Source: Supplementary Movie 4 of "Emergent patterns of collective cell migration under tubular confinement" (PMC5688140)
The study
The authors let sheets of epithelial cells (mainly MDCK, a dog kidney line) migrate into fibronectin-coated cylindrical microtubes in PDMS, 25 to 250 µm in diameter, and test how tube size affects the organisation and movement of the sheet.

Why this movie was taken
It is one of three velocity-field movies, for 25, 100 and 250 µm tubes; this one is the 25 µm tube. The MDCK cells stably express Histone1-GFP, which marks nuclei (shown in white/grey); no drug treatment is mentioned. Confocal z-stacks of the whole tube were computationally cut open and flattened, so the horizontal axis is the tube circumference (left and right edges are neighbours in the real tube) and the vertical axis is the tube length. Overlaid arrows are local velocity vectors from particle image velocimetry; their colour gives speed, from 0 (blue) to 0.3 µm/min (red). Single panel, frames 10 min apart, clock in h:min from 00:00 to 17:00. Scale bar 30 µm.

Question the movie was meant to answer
In which directions and how fast do cells move in different parts of the sheet, and does this change over time?

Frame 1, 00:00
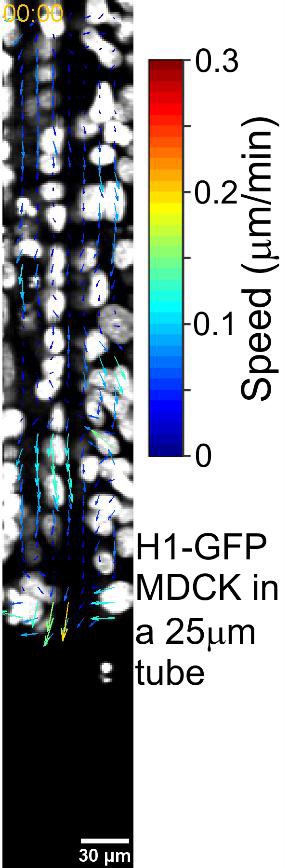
An MDCK epithelial sheet lines a fibronectin-coated tube so narrow that its circumference, about 80 µm, holds only a handful of nuclei abreast. Histone1-GFP marks those nuclei; the cell bodies, junctions and any lamellipodia at the free edge are unlabelled. In flat MDCK sheets, cells at a free edge crawl by actin-driven protrusion and integrin traction, while E-cadherin junctions pass forces to followers, which also crawl. Here the sheet closes on itself, so the edge is a ring and cells must curve around a tight wall. The experiment asks whether motion under this confinement stays directed along the tube, how fast it is, and how far behind the front it is coordinated.

At the start, the sheet is already advancing into empty tube, but unevenly. The fastest motion, roughly 0.15–0.2 µm/min, is forward at the leading edge, while some edge cells move around the circumference at about 0.1 µm/min. A group several cell rows back moves forward at a similar 0.1 µm/min, yet much of the sheet is slower, so coordination is probably local. Many nuclei form files along the tube axis. The small paired bodies ahead of the front are probably fragments of a dead cell.

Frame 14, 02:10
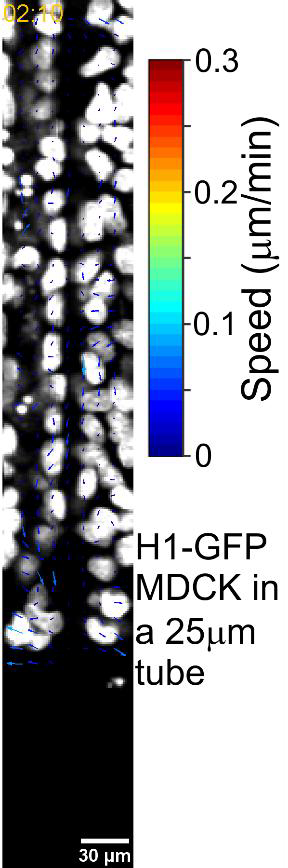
The sheet advances only slightly, because brief axial displacements partly cancel instead of building into steady flow. At 00:10 nearly all of it surges forward, and at 00:20 it moves back by almost as much, about 1 µm far behind and 2–4 µm near the edge. A stage shift would move everything equally, yet this motion grows toward the front and the debris ahead does not follow it. The tissue therefore probably stretches and recoils as one through its junctions, though the cause is not visible. By 00:40–00:50 broad forward motion returns, with edge vectors of 0.2–0.3 µm/min. A weak, uniform backward step at 01:10 could be a small registration shift.

Forward motion resumes around 01:40, then falls mostly below 0.05 µm/min by 02:10, leaving mainly slow circumferential motion at the edge. The front has gained roughly one nuclear length while the files behind largely keep their order, so the opening speeds were momentary.

Several rows back, a large, grainy nucleus condenses by 00:40, and at 01:00 its chromatin separates obliquely, partly lengthwise and partly around the circumference. Small compact bodies among intact nuclei are probably apoptotic fragments.

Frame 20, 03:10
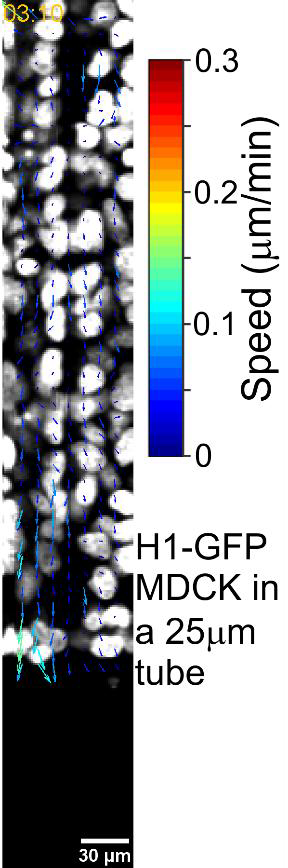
The sheet resumes net forward motion, but different neighbourhoods advance in turn rather than together. Around 02:20–02:30 the edge cells on one flank surge at 0.2–0.3 µm/min, then nearly stop; by 02:50 faster vectors lie mainly along the opposite flank of the edge ring. The edge nuclei end up roughly 8 µm further along the tube, about 0.13 µm/min on average, so the peaks were brief.

Behind them, patches of followers move axially at 0.1–0.15 µm/min, first near the front, then several rows back at 02:50, before slowing. This could mean leaders pull followers through junctions, but the fast patch shifts forward again by 03:00, so it is not a clean rearward wave. Followers crawling independently would also fit.

Mid-sheet, two nuclear files draw closer around the circumference, so cells adjust sideways while still heading forward. An isolated backward vector at the edge is probably a tracking error, since the nuclei there do not recoil.

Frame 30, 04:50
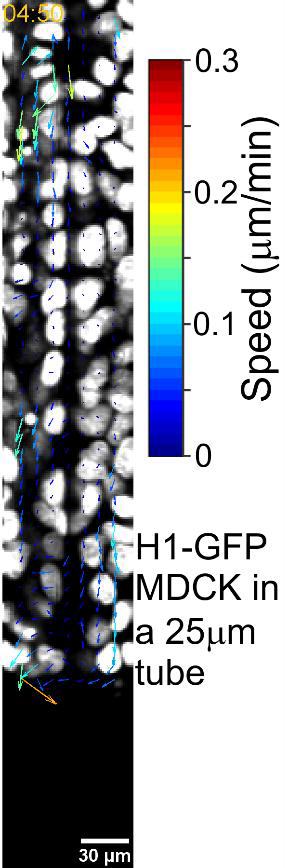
The sheet keeps moving forward, but more slowly, while a cell just behind the leading ring divides. Its nucleus enlarges and turns grainy by 03:30, its chromatin condenses by 03:40, and by 04:00 two bright chromatin plates have separated mostly along the tube axis, as expected of anaphase. Dimmer, rounder nuclei nearby at 04:20–04:30 probably include a decondensing daughter. Far behind, a second nucleus turns grainy at 04:30 and splits lengthwise by 04:50. An axial spindle adds cells along the direction of travel, but two divisions cannot show that confinement sets their orientation.

Forward vectors of 0.2–0.3 µm/min cluster around the first cell at 03:30, so some of that speed is probably changing chromatin texture misread as migration. Edge nuclei advance only about 7 µm over the interval, roughly 0.07 µm/min.

Flow becomes mixed around 04:00, including backward motion mid-sheet, and by 04:30 forward motion at 0.1–0.15 µm/min passes to cells on the opposite flank, persisting more weakly at 04:50. This supports neighbourhoods advancing in turn, though what switches them remains unclear.

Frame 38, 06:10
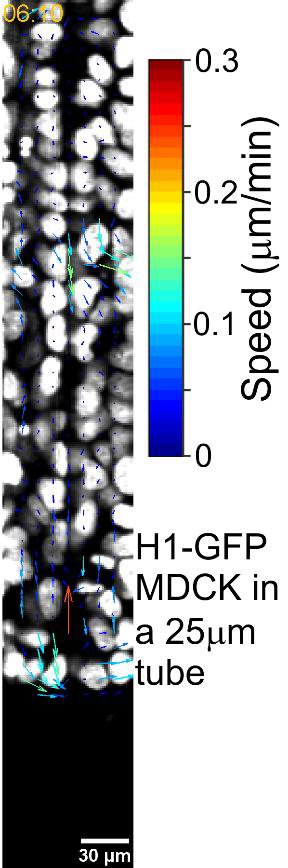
A second cell near the front divides along the tube axis. Its chromatin forms a compact metaphase plate across the axis by 06:00, and by 06:10 two parallel plates have separated lengthwise in anaphase. Spindles in other cultured cells follow cell shape or applied stretch (PMC4169662), so axially stretched cells could explain this, but their outlines are unlabelled and these few divisions remain a small sample. The isolated fast backward vector beside the plates is probably a tracking error from this chromatin change.

The sheet still advances in bursts. One flank surges at 0.15–0.2 µm/min at 05:00, then motion largely fades. At 05:40 forward flow of about 0.1 µm/min spans most of the circumference near the front, the broadest coordination since the opening hours. By 06:00 edge cells turn partly circumferential while the followers just behind speed up. Rows much further back were already moving forward at 05:50, and the patch there at 06:10 surrounds a single enlarged nucleus whose changing chromatin may inflate its vectors. The order therefore does not show a pull passing steadily rearward. Edge nuclei gain only about 7 µm, or 0.09 µm/min.

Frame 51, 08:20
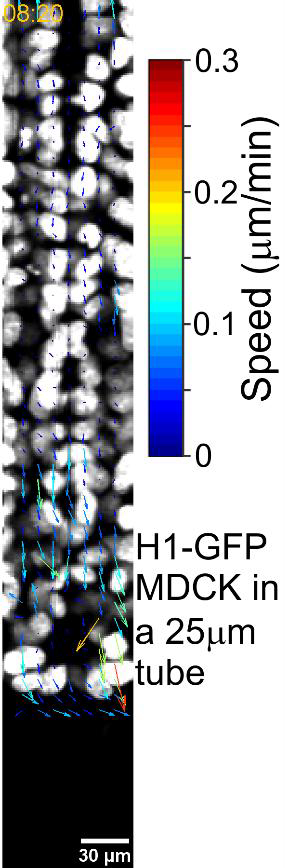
Coordination breaks down and then returns, leaving the front only a few micrometres further along. At 06:30 the edge ring moves forward while followers over several rows move backward at 0.1–0.2 µm/min or more. Opposite motions in one frame argue against a simple stage shift; followers may be recoiling or crawling independently, and the nearby division probably disturbs some vectors. Mixed flow persists until, by 08:20, forward motion near 0.1 µm/min spans much of the front region, with one edge flank faster.

Cells keep dividing meanwhile, and not all in the same direction. Mid-sheet, a grainy nucleus forms a plate across the tube axis by 06:30 and its chromatin separates lengthwise by 06:50. Behind the front, another plate forms across the axis by 07:10 and separates obliquely lengthwise at 07:20. Nearer the edge, a nucleus condenses into a ring by 07:20 and a compact mass by 07:40; at 07:50 that mass is replaced by compact bodies on either side of it around the tube. This is probably a circumferential division, though a neighbour's nucleus makes one daughter uncertain. Axial orientation is therefore at most a bias. The nucleus-poor patch behind the edge need not be a hole, since cell bodies are unlabelled.

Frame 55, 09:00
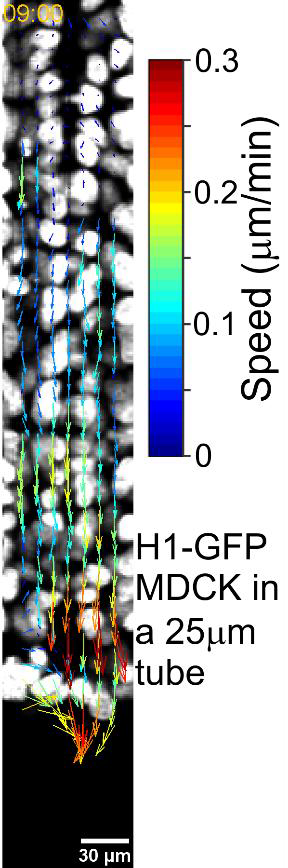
The sheet enters its most sustained coordinated advance so far. By 08:30, cells around most of the circumference move forward together over roughly 300 µm, while those further back stay slow. Flow weakens around 08:40 without reversing, then strengthens by 09:00: about 0.05–0.1 µm/min at the back of the moving region, 0.1–0.2 mid-way, and 0.2–0.3 near the front. That gradient means the tissue is being stretched axially, as expected if front cells pull followers through junctions. However, the moving zone appears within one 10 min frame, too fast to show where it began.

Nuclei behind the edge carry out this motion themselves, advancing about 12 µm and entering the nucleus-poor patch. Coordination is incomplete: a dim pair on the opposite flank barely moves, so neighbours must shear past it. One edge nucleus gains about 13 µm while others gain roughly 6, making the ring oblique, probably around a leader-like cell. The arrows converging ahead of the nuclei lie in unlabelled space and are unreliable.

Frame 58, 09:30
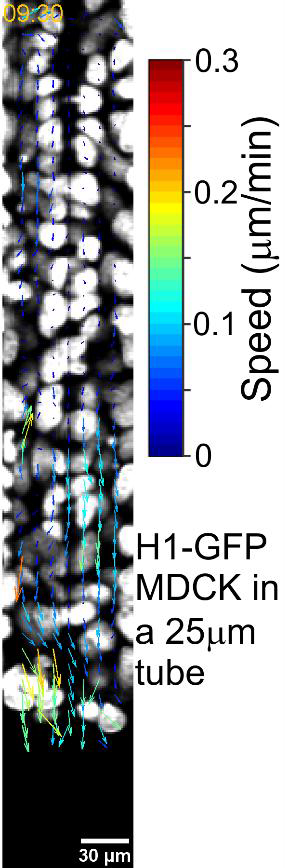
The coordinated advance breaks up, and followers briefly catch up with the front. By 09:10 rows further back have nearly stopped, leaving fast flow of 0.2–0.3 µm/min on one side of the tube near the front. By 09:20 the edge has mostly slowed, while cells several rows behind still move at 0.15–0.2 µm/min. The speed gradient has therefore reversed, so the stretch seen at 09:00 partly relaxes as tissue compresses axially. Delayed pulling through junctions would fit, though the early slowing at the rear rules out one simple rearward wave.

By 09:30 the lagging edge flank surges at 0.15–0.2 µm/min, and the dim pair behind it begins to move forward, again showing neighbourhoods taking turns. The leading nucleus keeps advancing, by roughly 7 µm, but also veers about 5 µm around the circumference, and a nuclear gap opens between it and the lagging group. Leader cells probably explore the wall by lamellipodia here; whether their junctions stay intact cannot be seen.

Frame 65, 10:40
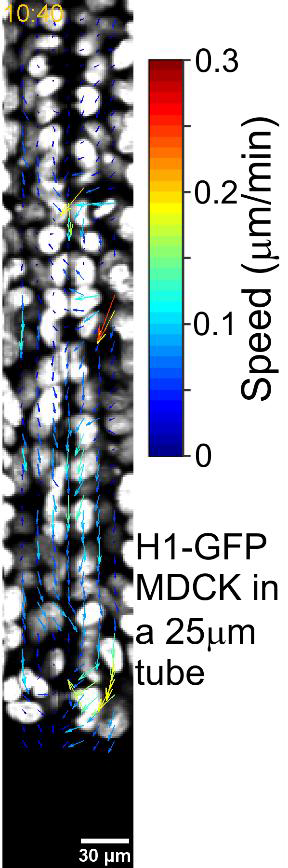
The advance stalls for about an hour, then restarts. Edge cells still move forward at 09:40, but by 09:50 the front and several follower rows move backward, at roughly 0.1 and locally 0.15–0.2 µm/min, while cells further back hardly move. That regional limit favours a real recoil over a stage shift, probably as edge cells lose traction against taut junctions, although displacements this small are hard to confirm nucleus by nucleus.

From 10:00 to 10:30 most cells are slow, and the ring ends almost where it was at 09:30. The pause is used to rearrange: the clustered nuclei on one edge flank settle into two lying around the circumference, while on the other flank a follower's nucleus lengthens axially and closes on the stalled edge. By 10:40 forward flow near 0.1 µm/min spans many rows, and that flank reaches about 0.2. Followers moving behind a nearly static ring suggests active crawling as well as pulling by leaders. The isolated fast backward vectors at 10:30 are probably tracking errors.

Far behind the front, a nucleus condenses at 10:10 and forms a tilted plate by 10:30, and its chromatin separates mostly lengthwise by 10:40, so division continues in slow tissue too.

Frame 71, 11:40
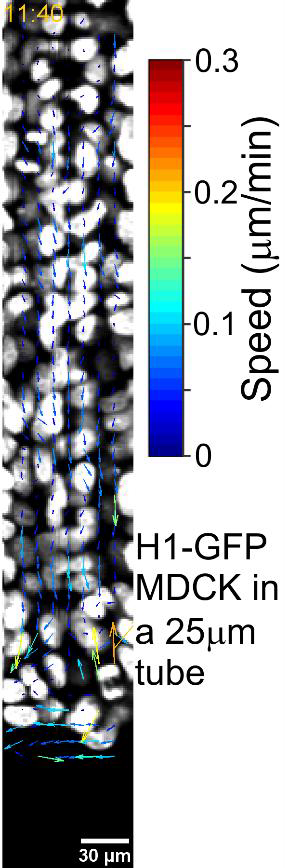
Division now dominates near the front, while the advance loses coordination again. The flank follower whose nucleus had lengthened axially rounds up by 11:10, turns grainy at 11:20, forms a metaphase plate across the tube axis at 11:30 and reaches anaphase along it by 11:40. Two cells further back also form transverse plates; one separates axially at 11:10, the other by 11:40. Repeated axial divisions strengthen the case that orientation is biased, despite the earlier oblique and probably circumferential ones. Axial cell shape or tension could set the bias, though confinement's role still needs the wider tubes for comparison. Fast backward vectors beside the new anaphase mainly reflect separating chromatin.

At 10:50 one edge flank surges at 0.2–0.3 µm/min while followers move backward near 0.1, so the tissue between is stretched; this argues against followers simply pushing the edge. Motion fades, returns forward near 0.1 at 11:20, and by 11:40 is slow but widespread. The surging flank's edge nucleus gains roughly 8 µm, mostly by 11:00; the other flank gains only about 3.

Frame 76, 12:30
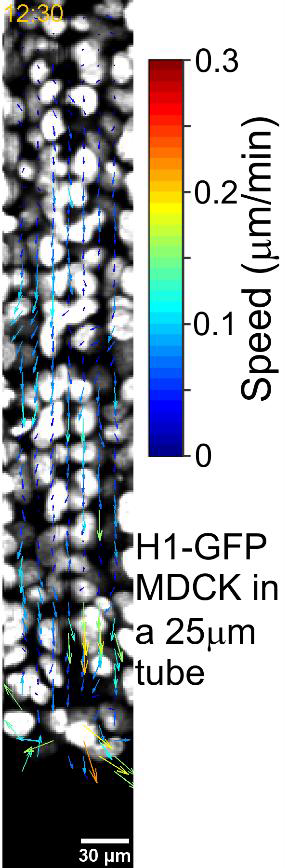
The newly divided cell near the front completes an axial division, and its daughters resume interphase as part of the advancing flank. By 11:50 their chromatin lies about 23 µm apart along the tube. The rear daughter then rounds up its nucleus and hardly moves, while the forward one, probably the dim enlarging nucleus, closes on the edge, leaving them about 30 µm apart by 12:30. Division here thus helps extend the tissue lengthwise.

The advance still comes in bursts. At 11:50 cells behind the opposite edge flank move backward at about 0.1 µm/min; by 12:00 the same region flows forward at 0.15–0.2, and the daughters' flank reaches 0.2–0.3. The edge then slows and its motion becomes mixed, before forward flow near 0.1 spreads over many rows by 12:30, faster behind the rear daughter. One bright edge nucleus gains roughly 12 µm, its neighbours less, so the ring reshapes as it advances.

Mid-sheet, another cell enters mitosis: its nucleus turns ragged at 12:00, where an isolated fast vector marks the chromatin change rather than migration. It forms a plate across the axis by 12:10, slightly tilted by 12:20, whose chromatin is probably separating lengthwise by 12:30.

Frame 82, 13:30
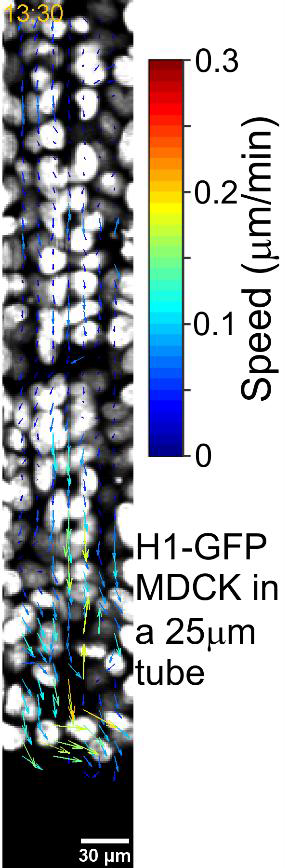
The advance stalls, recoils and restarts, while another cell near the front enters mitosis. Forward flow persists along one flank at 12:40, but by 12:50 cells on the opposite flank move backward at 0.1–0.2 µm/min over several rows, and this spreads more weakly around the front by 13:00. Cells further back stay slow, so as at 09:50 this is probably a local elastic recoil or loss of traction. By 13:20 forward motion of 0.1–0.3 µm/min returns over many rows, then by 13:30 edge cells turn partly circumferential. The ring gains only a few micrometres at most, its nuclei now spaced more evenly around the tube.

The mitotic nucleus, just behind the presumed rear daughter, grows grainy by 12:50, condenses by 13:10 and forms a plate across the tube axis by 13:20, still unseparated at 13:30. That predicts another axial division. The fastest vectors beside it at 13:10–13:20 probably partly reflect condensing chromatin, not migration.

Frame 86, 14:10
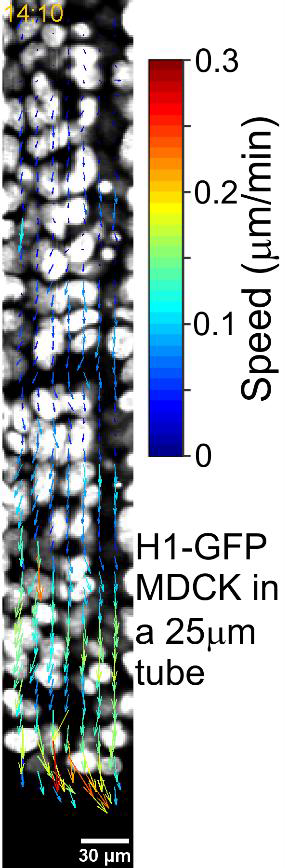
The dividing cell confirms the predicted axial division. Its transverse plate splits by 13:40 into two chromatin masses about 20 µm apart, mainly lengthwise and slightly oblique. The rear mass rounds and dims by 14:10, while the forward one rounds beside a neighbour's nucleus, as expected of daughters returning to interphase. The fast backward vectors at 13:30–13:40 therefore largely track separating chromatin, not retreating cells. A large, grainy nucleus on the opposite flank may be preparing to divide.

Coordination returns from the followers outward. At 13:40 a central file moves forward at 0.15–0.2 µm/min while the edge is slow and mixed. Flow covers more neighbours at 13:50–14:00, and by 14:10 nearly the whole circumference advances at 0.1–0.15, with 0.2–0.3 or more at the edge. Followers starting first argues for their own crawling, perhaps with pushing, while the final gradient again stretches the tissue. On one edge flank the leading dim nucleus gains roughly 8 µm, and a bright nucleus just behind it, mostly after 13:50, gains probably about 20 µm and draws level. Other edge cells gain about 3, so the ring becomes oblique again.

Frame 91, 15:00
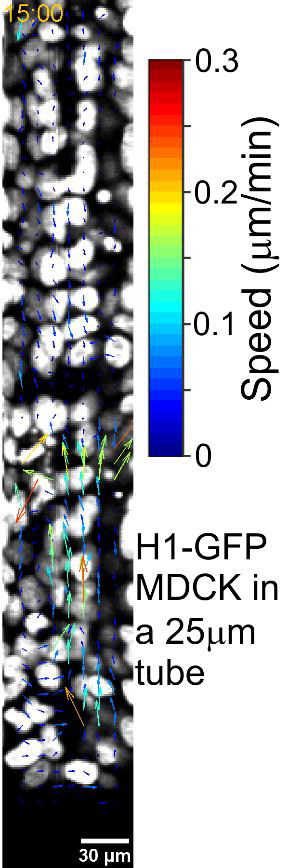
The coordinated advance breaks up within 10–20 min, and some followers end up recoiling. At 14:20 cells on one side of the tube nearly stop, while those opposite keep moving forward at 0.1–0.2 µm/min through 14:30. The fast flow at the two cut edges is really one continuous strip, so neighbours must shear past the stalled side. Its edge nuclei gain roughly 8–10 µm, others about 6–7, making the ring slightly less oblique.

By 14:40 the front has almost stalled, and its remaining motion turns largely circumferential. At 15:00 a file on the side that stalled first flows backward at 0.1–0.2 µm/min over several rows, while the edge holds its place. Taut junctions retracting after traction drops would fit, though displacements of 1–2 µm are hard to confirm from nuclei.

Behind that file, neighbouring cells enter mitosis: one nucleus condenses into an irregular mass by 14:50 and an oblique plate by 15:00, and another beside it becomes compact and irregular. The disordered fast vectors there from 14:40 therefore largely follow changing chromatin, not migration.

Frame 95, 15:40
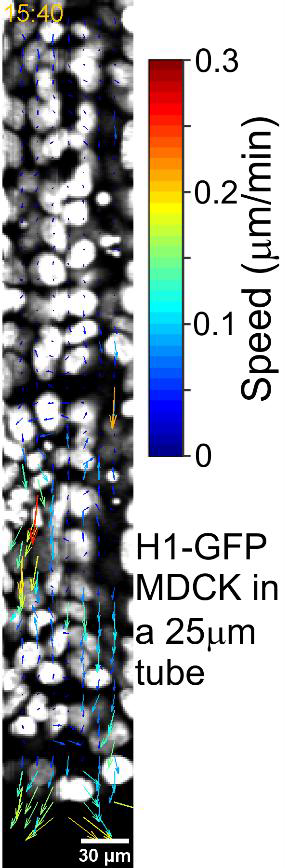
The edge advances while followers recoil, so the tissue between them is stretched along the tube. From 15:00 to 15:20 a file several rows long flows backward at 0.15–0.25 µm/min or more. The nuclei now confirm this: a bright follower retreats about 6–8 µm, mostly by 15:20, while its neighbour hardly moves. The leading bright nucleus barely moves until 15:10, then gains roughly 10 µm, adding about 15 µm to its separation from that follower. Loss of traction at the edge therefore no longer explains this recoil well; contraction further back is more likely.

The file recoils toward a cluster of dividing cells. One cell's oblique plate separates by 15:10, and its neighbour forms a transverse plate at 15:10 that separates by 15:20, both mainly along the tube with chromatin about 15–17 µm apart. By 15:40 the first pair's chromatin has rounded. Rounding MDCK cells contract their actomyosin cortex (PMC4696517), so axially long cells shortening for division could draw followers back, though this is one coincidence.

The recoil fades by 15:30, and by 15:40 some followers move forward near 0.1 µm/min, as a delayed pull through junctions would predict. A dim edge nucleus gains almost nothing, so the uniformly fast edge arrows overstate the coordination. Fast vectors near the dividing cells are unreliable. Two small round bodies nearby, unchanged throughout, are probably older apoptotic fragments.

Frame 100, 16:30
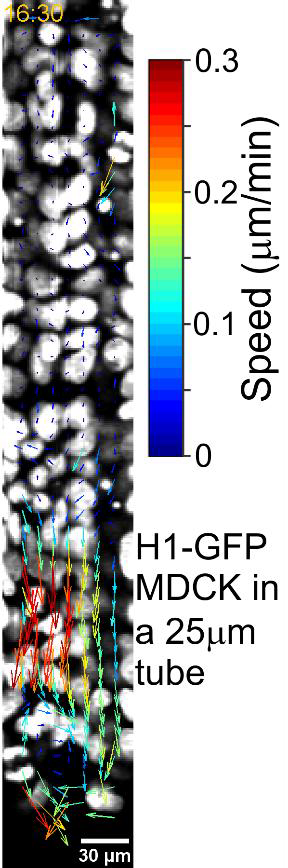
An edge cell divides along the tube axis while the sheet recovers a broad forward flow behind it. Its large bright nucleus shifts around the circumference across the cut seam by 16:10, forms an oblique rod-like plate at 16:20 and, by 16:30, two parallel chromatin plates about 12 µm apart lengthwise, as in anaphase. So axial divisions extend to the leading ring itself. Backward vectors near it partly track chromatin. Within the mid-sheet cluster a third cell also divides axially: its transverse plate at 15:50 splits into two plates about 18 µm apart by 16:00.

The edge is mixed or retreating at 16:00, but by 16:20 forward motion near 0.1 µm/min spans many rows and most of the circumference. By 16:30 followers on one flank reach 0.3 or more, while the cluster ahead stays slow, so tissue there should compress; pulling by the edge alone does not explain this. A grainy nucleus at 16:20, condensing by 16:30, may inflate those speeds.

The dim edge nucleus that had lagged gains roughly 10 µm, whereas the bright leader moves mainly sideways, so the ring evens out.

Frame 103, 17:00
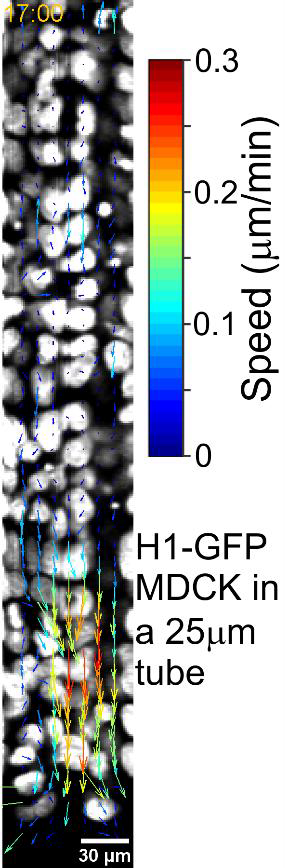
The front ends the movie in another uneven surge, with followers advancing faster than the edge. At 16:40 forward flow reaches 0.2–0.3 µm/min in the front rows and weakly includes cells far behind, though that brief rear motion could include a small stage shift. By 16:50 the fastest flow lies in a central file and reaches the bright nuclear cluster behind the edge. By 17:00 the flank that was fastest at 16:30 has nearly stopped, while its neighbours continue at 0.15–0.25 and must shear past it.

The cluster gains roughly 10 µm and the edge nuclei about 5, so the tissue between them compresses and cells fill the former nuclear gap. This again fits followers crawling actively, or being pushed, better than pulling by the edge alone.

The edge cell completes its axial division: by 16:50 its presumed daughters' chromatin has rounded into two nuclei, 15–18 µm apart lengthwise. They then hardly advance, perhaps while rebuilding adhesions on the stalled flank.

Further back on that flank, the nucleus that condensed at 16:30 divides the other way: its plate lies lengthwise at 16:40, and by 16:50 two parallel plates are nearly 20 µm apart around the circumference. Axial division is thus a bias, not a rule.

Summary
MDCK cells line the tube as a closed epithelial sheet and migrate into empty tube as a ring-shaped front. In flat sheets, edge and follower cells crawl and share forces through junctions; here only Histone1-GFP nuclei are visible, so forces must be inferred. The front nuclei gained roughly 110–125 µm in 17 h, about 0.11–0.12 µm/min on average, in bursts. An opening surge and recoil (00:10–00:20) and broad flow at 00:40–00:50 gave way to local groups advancing in turn, slowest at 04:00–08:00. Broad coordinated flow lasted longest at 08:30–09:00 and returned near 14:10 and 16:20–17:00. Backward motion at 06:30, 09:50, 12:50 and 15:00–15:20 alternated with restarts. Sometimes the edge outran its followers and stretched the tissue (09:00, 15:10); sometimes followers moved first or faster (13:40, 17:00). That fits active crawling throughout the sheet combined with junctional pulling. Cells kept dividing, near the front and far behind, mostly lengthwise (04:00, 06:10, 11:40, 13:40, 15:10–16:00, 16:30).

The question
Cells move mainly forward along the tube, with temporary circumferential motion at the edge and backward motion among followers; no sustained rotation or swirl appears. Net forward drift falls from about 0.09 µm/min near the front to about 0.05 some 250–340 µm behind it, so the sheet lengthens as it advances. Front regions commonly reach 0.1–0.2 µm/min, with bursts to 0.3 or more. Flow changes over tens of minutes: it is patchy at 00:00 and 06:10, spans many rows at 10:40, covers nearly the whole circumference at 00:40 and 14:10, and is fast but one-sided at 17:00. The longest broad episode comes after 08:00, but speed does not rise steadily and one tube cannot establish a trend. The movie answers partly: the pattern is clear, but dividing nuclei, unlabelled space and possible small stage shifts distort individual vectors. The effect of tube size needs the wider tubes.

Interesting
Divisions are mostly axial, including at the edge (06:10, 11:40, 16:30), but one was oblique (01:00), one probably circumferential (07:50) and one clearly so (16:50). Axial cell shape or tension may bias spindles, extending the sheet lengthwise. I am fairly confident of the bias, less so of its cause. Measure division angles across tube diameters with membrane and spindle labels, and perturb LGN/NuMA.

Front tissue alternates between stretch and compression (09:00–09:20, 15:10, 17:00). Followers may generate their own traction, with junctions relaying force both ways. Confidence is moderate, because nuclei support only some episodes. Track nuclei with junction and myosin reporters, and inhibit Rac in mosaic followers or weaken E-cadherin.

Followers recoiled at 15:00–15:20 toward a cluster of cells that were dividing (15:00–16:00). Mitotic MDCK cells round by actomyosin contraction (PMC4696517); if axially long cells shorten as they round, they might pull the sheet backward. Confidence is low, since this is one coincidence. Image myosin and membranes through such clusters, and test whether blocking entry into mitosis removes the recoils.

